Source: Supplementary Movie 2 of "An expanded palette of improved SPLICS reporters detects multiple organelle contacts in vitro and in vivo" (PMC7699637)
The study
The authors build split-GFP sensors (SPLICS) that report where two organelles lie close together, and test them in HeLa cells, cultured rodent hippocampal neurons and living zebrafish embryos.

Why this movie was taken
It is part of the time-lapse imaging of the short-range ER–mitochondria sensor in a living animal. A 24 hours post fertilization zebrafish embryo (s1102t:GAL4 line, injected with pT2-DsRed-UAS-SPLICS-S-P2A ER–MT) was anaesthetised, mounted in low-melting agarose and imaged by confocal microscopy at 20–23 °C. No drug or mutation is tested. One GFP fragment is on the ER and the other on the outer mitochondrial membrane; green appears where they join, at a designed separation of about 8–10 nm. Green therefore marks contact sites, not whole organelles. Only green is seen in the frames checked. Single panel, a high-magnification view of one Rohon-Beard sensory neuron, with its soma and axon. The methods give 12–18 s between frames and 10 min in total for such recordings; the exact interval here is not stated. No clock or scale bar is visible.

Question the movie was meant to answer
How does the contact-site signal in the soma and axon behave over time, if it changes at all?

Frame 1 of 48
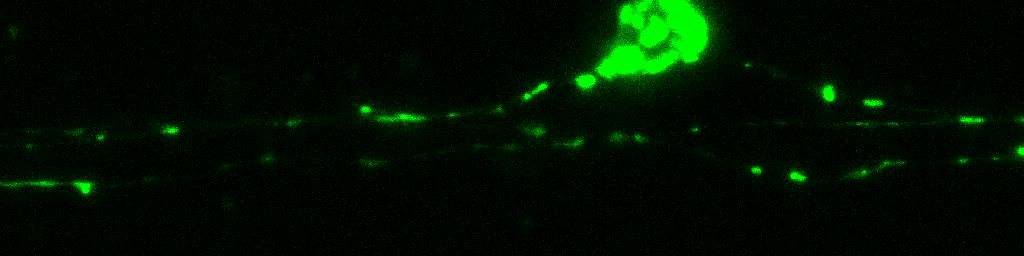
The Rohon-Beard cell is a primary sensory neuron of the dorsal spinal cord. It sends central axons toward head and tail and a peripheral branch to the skin, where it detects touch. Its ER is known from other neurons to run as one continuous network into the axons (PMC7025499), whereas axonal mitochondria are separate units that motors carry along microtubules or that dock. Where the two membranes come within about 10 nm, they can exchange calcium and lipids, and contacts can mark sites of mitochondrial division. SPLICS reports those appositions, so the recording tests whether contacts stay put, travel, or appear and vanish.

At the start, the soma is packed with contacts, which merge into thick, saturated clumps around darker gaps, so individual sites and modest changes there cannot be resolved. Its dorsal end lies outside the view, so contacts can also enter or leave there unseen. Neurites leave it on both sides, and in them contacts are sparse: discrete spots and short streaks separated by nearly dark stretches, as expected if each marks ER lying against one mitochondrion or a small cluster. A further process passing beneath the soma carries similar spots and separates into two strands to its right; these may be branches or neighbours' axons, since Rohon-Beard central axons share one dorsal longitudinal bundle (PMC3121664). One frame cannot separate docked from moving contacts. Because split GFP, once joined, separates poorly (PMC5988678), a travelling spot would probably be a mitochondrion carrying its labelled contact.

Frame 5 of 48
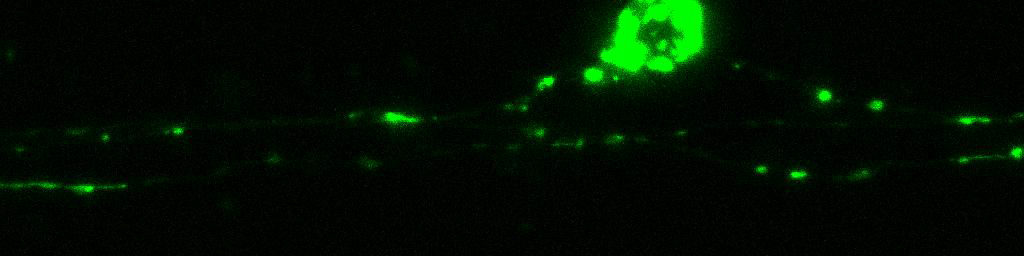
The axons hold two populations of contacts: some sit still while others travel. In the neurite left of the soma, two small spots advance steadily toward the cell body, one covering roughly two-thirds of a soma width. A brighter spot beside a stationary streak holds for three frames, then closes on it and the two can no longer be separated. The quickest run is on the upper of the two strands right of the soma: within about one frame a faint streak slides outward and runs into a brighter streak, and its former place is nearly empty by the third frame. In the lower process, another streak leaves its neighbour and slides away more slowly to meet another spot. Several other contacts barely shift, so drift of the embryo cannot explain this.

Motor-driven mitochondria carrying their joined contacts along microtubules would probably produce these runs, and docking the pauses. The ER partner would have to slide or be dragged along. The meeting spots may have fused or merely overlap. The strands to the right may belong to a neighbouring cell, so transport direction relative to a cell body is uncertain there.

In the soma, the clumps shift around a widening dark centre, possibly the nucleus, but a small focus change could do the same.

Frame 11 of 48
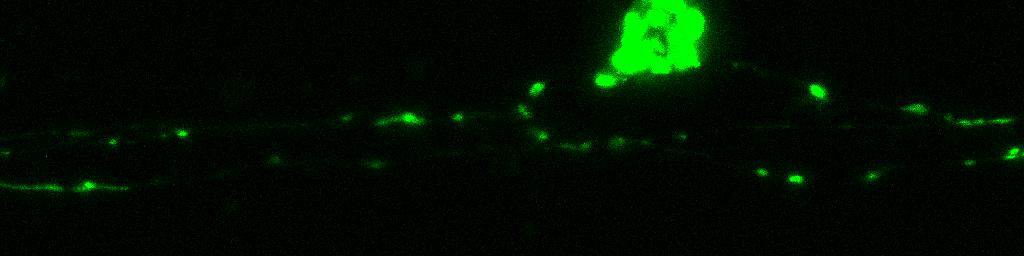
The neuron moves contacts both toward and away from its soma, in runs broken by pauses. In the right neurite, one spot makes most of its outward run within two frames, then slows, stretches and dims, while its neighbour nearer the soma hardly moves. In the left neurite, a spot emerges from the soma-facing end of the bright streak, pauses for about three frames, then advances toward the soma. The spot that earlier closed on this streak may therefore have only passed alongside it, although mitochondrial division could also release a piece. Nearer the soma, one large contact creeps inward while the next drifts slowly outward.

Mitochondria switching between motor-driven runs and docking would probably explain this. Farther out on the right, a streak becomes a beaded row, suggesting several contacts along one elongated mitochondrion or a close chain of them.

In the soma, the dark centre partly fills again, so its earlier widening was not lasting; clump movement or focus could explain both.

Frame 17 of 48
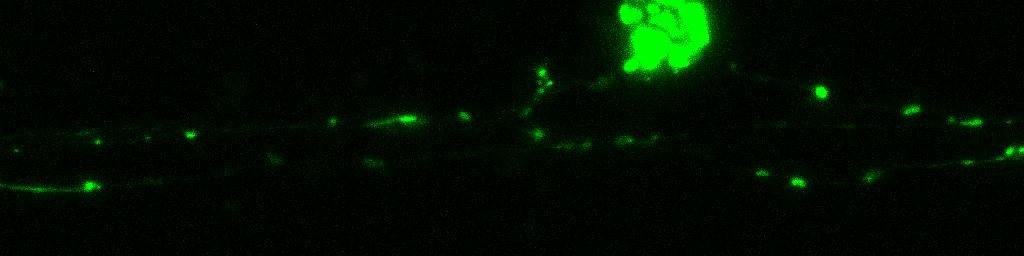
The neuron now returns a large contact from its left neurite to the soma. This contact first edges outward for about two frames, then reverses, stretches along its path and reaches the soma's edge within four frames, where saturation hides whether it fuses or merely lies alongside. A switch in motor dominance, from kinesin toward dynein, could produce the reversal. A faint patch remains along its route, either residual signal or another contact it had outshone.

Farther out, where the neurite bends, one bright contact spreads into several small, dimmer spots. Mitochondrial division would fit, but so would one mitochondrion unfolding or tilting through focus. On the right, the beaded row draws together into a short streak, which favours linked or closely bunched contacts over separately docked ones.

In the process beneath the soma, a spot slides left for four frames and stops beside another, while nearby contacts barely move. The soma's clumps keep rearranging, with its dark centre narrowing further, though focus may contribute.

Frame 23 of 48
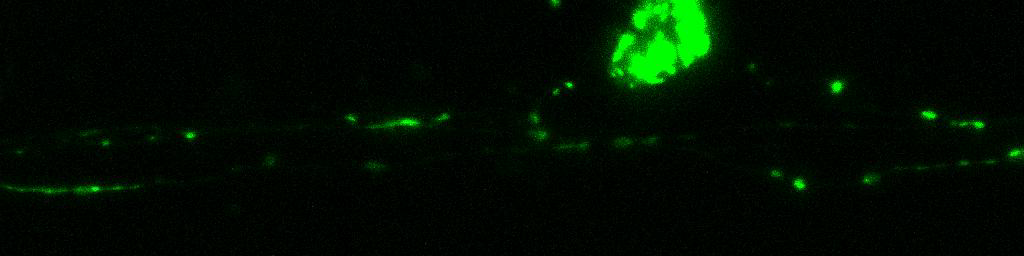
The neuron now sends its grouped contacts along separate paths. At the bend left of the soma, the largest spot leaves the cluster, moves dorsally over several frames and reaches the edge of the view, while a smaller one edges toward the soma. These different fates favour separate mitochondria, perhaps at a branch, over the single unfolding mitochondrion considered earlier. Farther out, two spots close on the same stationary streak from opposite sides without visibly merging.

In the lower process, the contact signal lengthens into thin, beaded strands at both ends of the view. On the left it extends past a nearly fixed spot, which dims. Mitochondria stretching or sliding along their tracks would fit, as would new contacts forming along the ER.

In the right neurite, the three contacts nearest the soma shift outward together by about a fifth of a soma width, while the row farther out hardly moves. That stretch of neurite probably shifted as a whole, rather than each contact being transported; field drift would have moved the outer row too.

The soma reorganises most abruptly in the last two frames: a clump separates at its left edge and gaps open. Mitochondrial rearrangement or a focus change could explain this.

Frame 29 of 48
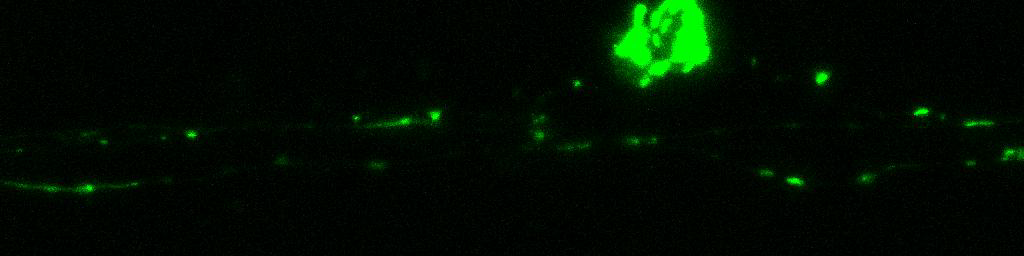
The neuron now reshapes its contacts mostly locally, with few long runs. In the right neurite, the large contact resolves into two touching spots stacked dorsoventrally for about two frames, draws back into one, then steps mainly dorsally, by about a quarter of a soma width, and only slightly toward the soma. Two mitochondria, or two contact patches on one turning mitochondrion, would fit better than a completed division. Its neighbours shift less, so transport probably adds to slight neurite movement.

Left of the soma, the smaller of two paired spots disappears after a faint upward streak, perhaps a fast mitochondrion caught mid-scan; its partner only creeps inward. Farther out, the spot at the long streak's soma-facing end becomes compact and brighter without merging, as docking would allow. In the lower process, the right-hand strand fades back into separate spots, so its extension was not lasting.

In the soma, the left clump rejoins its neighbours, while a contact appears beneath and links to the mass. A central gap then opens around an isolated contact. Reversible regrouping of mitochondria or changing focus could explain this.

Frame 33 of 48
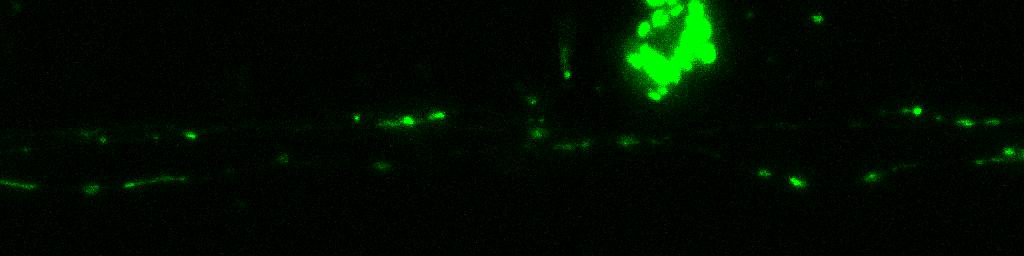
The neuron now loses contacts dorsally from both of its neurites. To the right, the large contact rests for one frame, then climbs about 0.6 of a soma width over three frames, shrinking and dimming at the end. A smaller contact beside the soma climbs almost as far over the same frames, and a faint patch between the two also rises. All had lain along the right neurite, and a faint signal stays on its line beneath the large contact. Separate carriers on dorsal branches would fit, but such parallel movement could also mean that this stretch of neurite is bowing or being pulled dorsally.

Left of the soma, a small spot creeps slightly away and then gains a faint dorsal trail, the second along about this line, which also suggests a track. At the bend, one of two paired spots lifts dorsally off its partner.

In the lower process, the long strand parts within one frame into two pieces that slide in opposite directions, leaving a fixed contact between them. Mitochondrial division could do this, as could two overlapping mitochondria pulling apart past a docked one.

In the soma, separate clumps join along the ventral side while the upper left arm breaks into rounded contacts, opening the centre. Mitochondrial regrouping or focus could explain this.

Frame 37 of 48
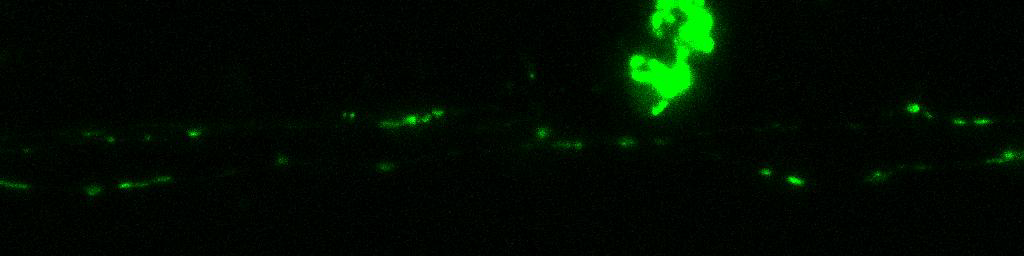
The neuron keeps its axonal contacts mostly docked while the soma remodels. In the soma, a round contact at the left settles onto the ventral mass over three frames, enclosing a small gap, and the bridge to the dorsal right clump thins to a neck. A two-lobed contact at the ventral tip straightens into a rod, parts briefly from the mass and touches it again. These shapes evolve gradually while axon spots just below stay put, so mitochondrial movement is likelier than field drift, though focus may still contribute.

Left of the soma, the trailing contact is gone within one frame. A spot appears dorsally in that same frame, but about a third of a soma width farther from the soma and above the bend, whose lifted contact disappears at the same time; it is probably that contact, now about 0.6 of a soma width higher. A faint spot near that line later could be another carrier. To the right, both climbing contacts reach the view's edge and fade out.

In the lower process, the soma-side piece of the divided strand holds for three frames, then slides back about 0.15 of a soma width toward the fixed contact it had left, as motor pulling after docking would produce. In the left neurite, the spot beyond the long streak's far end steps outward and resolves into two; division or separation of neighbours would fit.

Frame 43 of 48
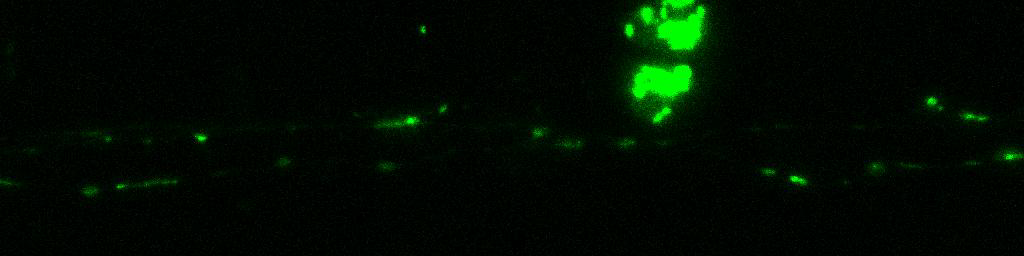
The neuron now sends contacts dorsally from its left neurite while the soma's contact mass divides into separate groups. A small spot leaves the soma-facing end of the long streak and climbs about 0.9 of a soma width over five frames, while the streak stays put. Just before, the paired spots beyond the streak's far end disappear as a dashed dorsal line flashes nearby for one frame. That line is probably a fast carrier caught mid-scan, and the pair its likely source. Dorsal departures have now come from several places along both neurites. Branches could explain some, but a Rohon-Beard cell is known to make a single peripheral axon, from its soma or nearby central axon (PMC3121664), so crossing axons or a pull from neighbouring tissue are also possible.

In the soma, the dorsoventral bridge narrows over about three frames and parts into a gap that stays open to the end of this interval. The ventral mass fills its small hole and becomes a transverse bar, the rod beneath it stays detached, and rounded contacts separate at the upper left. Mitochondrial regrouping probably explains this, but neither organelle division nor a focus change is excluded.

In the right neurite, the brightest spot creeps outward more than its neighbours; the lower process is mostly docked.

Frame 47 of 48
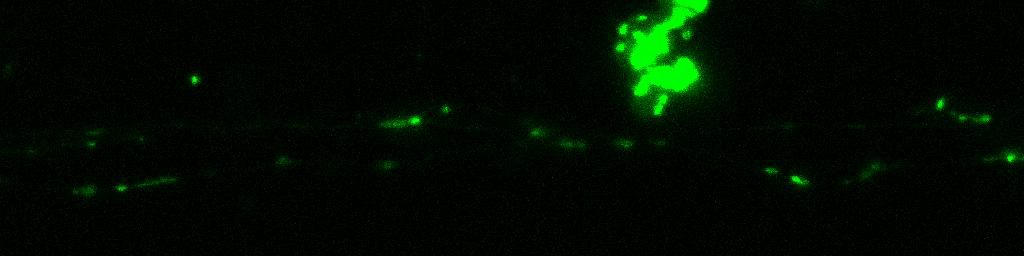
The neuron launches another contact dorsally from its left neurite, well beyond the long streak. The bright spot there lifts slowly at first, moves fastest between the third and fourth frames, then slows, climbing about 0.7 of a soma width. It dims, narrows along its path and rounds up brightly again, so it remains a recognisable unit. A mitochondrion carrying its ER contact along a branch or crossing axon would probably do this; scan blur may add to the elongation. The earlier climber fades near the view's edge, while most neighbouring axonal contacts stay docked.

The soma's two contact groups come back together: a small contact appears in the gap between them, then a lobe from the dorsal mass reaches the ventral bar one frame later. The gap therefore did not mark a permanent division. The rod below swings toward the bar. Mitochondria regrouping fits, though focus could contribute, and saturation hides any fusion.

In the lower process, right of the soma, a streak draws into its neighbouring spot, which then lengthens obliquely, suggesting local sliding or reshaping.

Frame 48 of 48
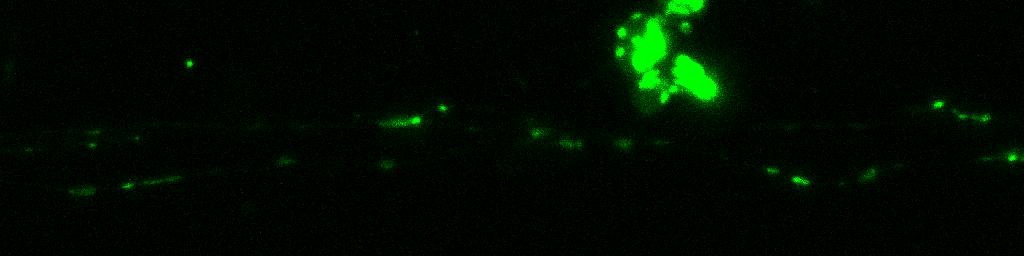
The soma makes one of its most abrupt rearrangements in this single interval. The transverse ventral bar becomes an oblique mass tilted down to the right, and its left lobe separates and now lies against the dorsal clump. The rod beneath resolves into two small contacts, one touching the oblique mass, and the dorsal bridge also opens. Axonal contacts just below hardly shift, so field drift cannot explain this. Mitochondria regrouping with their ER contacts probably does, though rotation through focus could contribute, and one frame cannot show whether the breaks last or involve division.

The left neurite's contact keeps climbing dorsally, about a fifth of a soma width, still compact. In the lower process, the long streak at far left slides slightly toward the soma's side while its neighbour edges away; most other contacts stay docked.

Over the recording, then, axonal contacts mostly persist, with a minority travelling both ways between pauses, while somatic contacts regroup continually. Joined split GFP may overstate that persistence.

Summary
A Rohon-Beard neuron probably keeps most axonal mitochondria docked against the ER while motors carry others along microtubules. SPLICS marks where the membranes lie about 8–10 nm apart, so moving spots are probably mitochondria carrying their contacts. The exact interval is not stated; at about 12–13 s per frame, 48 frames span about 10 min.

Early (frames 1–11, about 0–2 min), small contacts run toward and away from the soma with pauses, while neighbours stay put. A large contact reverses and reaches the soma by frame 17 (about 3.5 min). At frames 18–23 a cluster at the left bend splits along separate paths, one contact leaving dorsally (I assume up is dorsal). More climb dorsally around frames 30–35 (two together, right of the soma), 38–43 and 43–48. In the lower process, a long strand parts at frame 30, and its soma-side piece later slides partway back toward the fixed contact between the pieces.

The somatic contacts regroup throughout, from a compact mass to separate groups, with the most abrupt change at frames 47–48. Focus shifts may contribute, and the soma's dorsal end lies outside the view.

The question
Contacts in the axon form a mixed population. Most persist near their starting positions, while a minority travel both ways, pausing, reversing or stretching (frames 5, 11, 17, 33, 43 and 48). This fits later work on this sensor in Rohon-Beard axons, which found about 14% of contacts mobile (PMC11950385). In the soma, the contact-bearing masses continually regroup (frames 17, 29, 43 and 48).

The movie answers the question clearly for axonal movement and partly for the soma, where saturation hides individual contacts, fusion and intensity changes. Two contacts that stay docked in the lower process end about a quarter dimmer, as slow bleaching or a slight focus change would produce. It does not show whether contacts form or dissolve: disappearances may be departures, focus loss or bleaching, and joined split GFP may hold contacts together (PMC5988678). Without a mitochondrial marker, carriage by mitochondria is inferred. One recording, without a clock or scale bar, gives no reliable speeds.

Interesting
First, contacts leave the neurites dorsally at about six places, and none is seen to return. A Rohon-Beard cell normally has one peripheral axon, arising from the soma or nearby central axon (PMC3121664), so its own branches are unlikely to explain every site. Neighbouring axons may cross here, a neurite may be pulled dorsally, or fragments may be carried off by another cell. I am confident of the movement, but not of the track or carrier. A membrane marker with a z-stack would identify it, and a microtubule plus-end marker would show its polarity.

Second, both neurites next to the soma, well marked at frame 1, lose nearly all their contact signal; the left falls to about 13% by frame 43, far more than the docked contacts below. Bleaching or whole-field dimming cannot account for this. Much of the loss follows visible departures, into the soma or dorsally, without replacement. The faint signal between spots fades too, so the neurites may also have thinned, retracted or left focus. I am confident of the loss, but only partly of its cause. A cytosolic marker with volume imaging would distinguish these.

Third, the somatic mass breaks into groups while nearby axonal contacts hardly shift. This could be normal mitochondrial remodelling, a change in cell shape, or stress from imaging. My confidence in the cause is low. Lower gain, a membrane marker, varied light dose and Drp1 inhibition would test these.

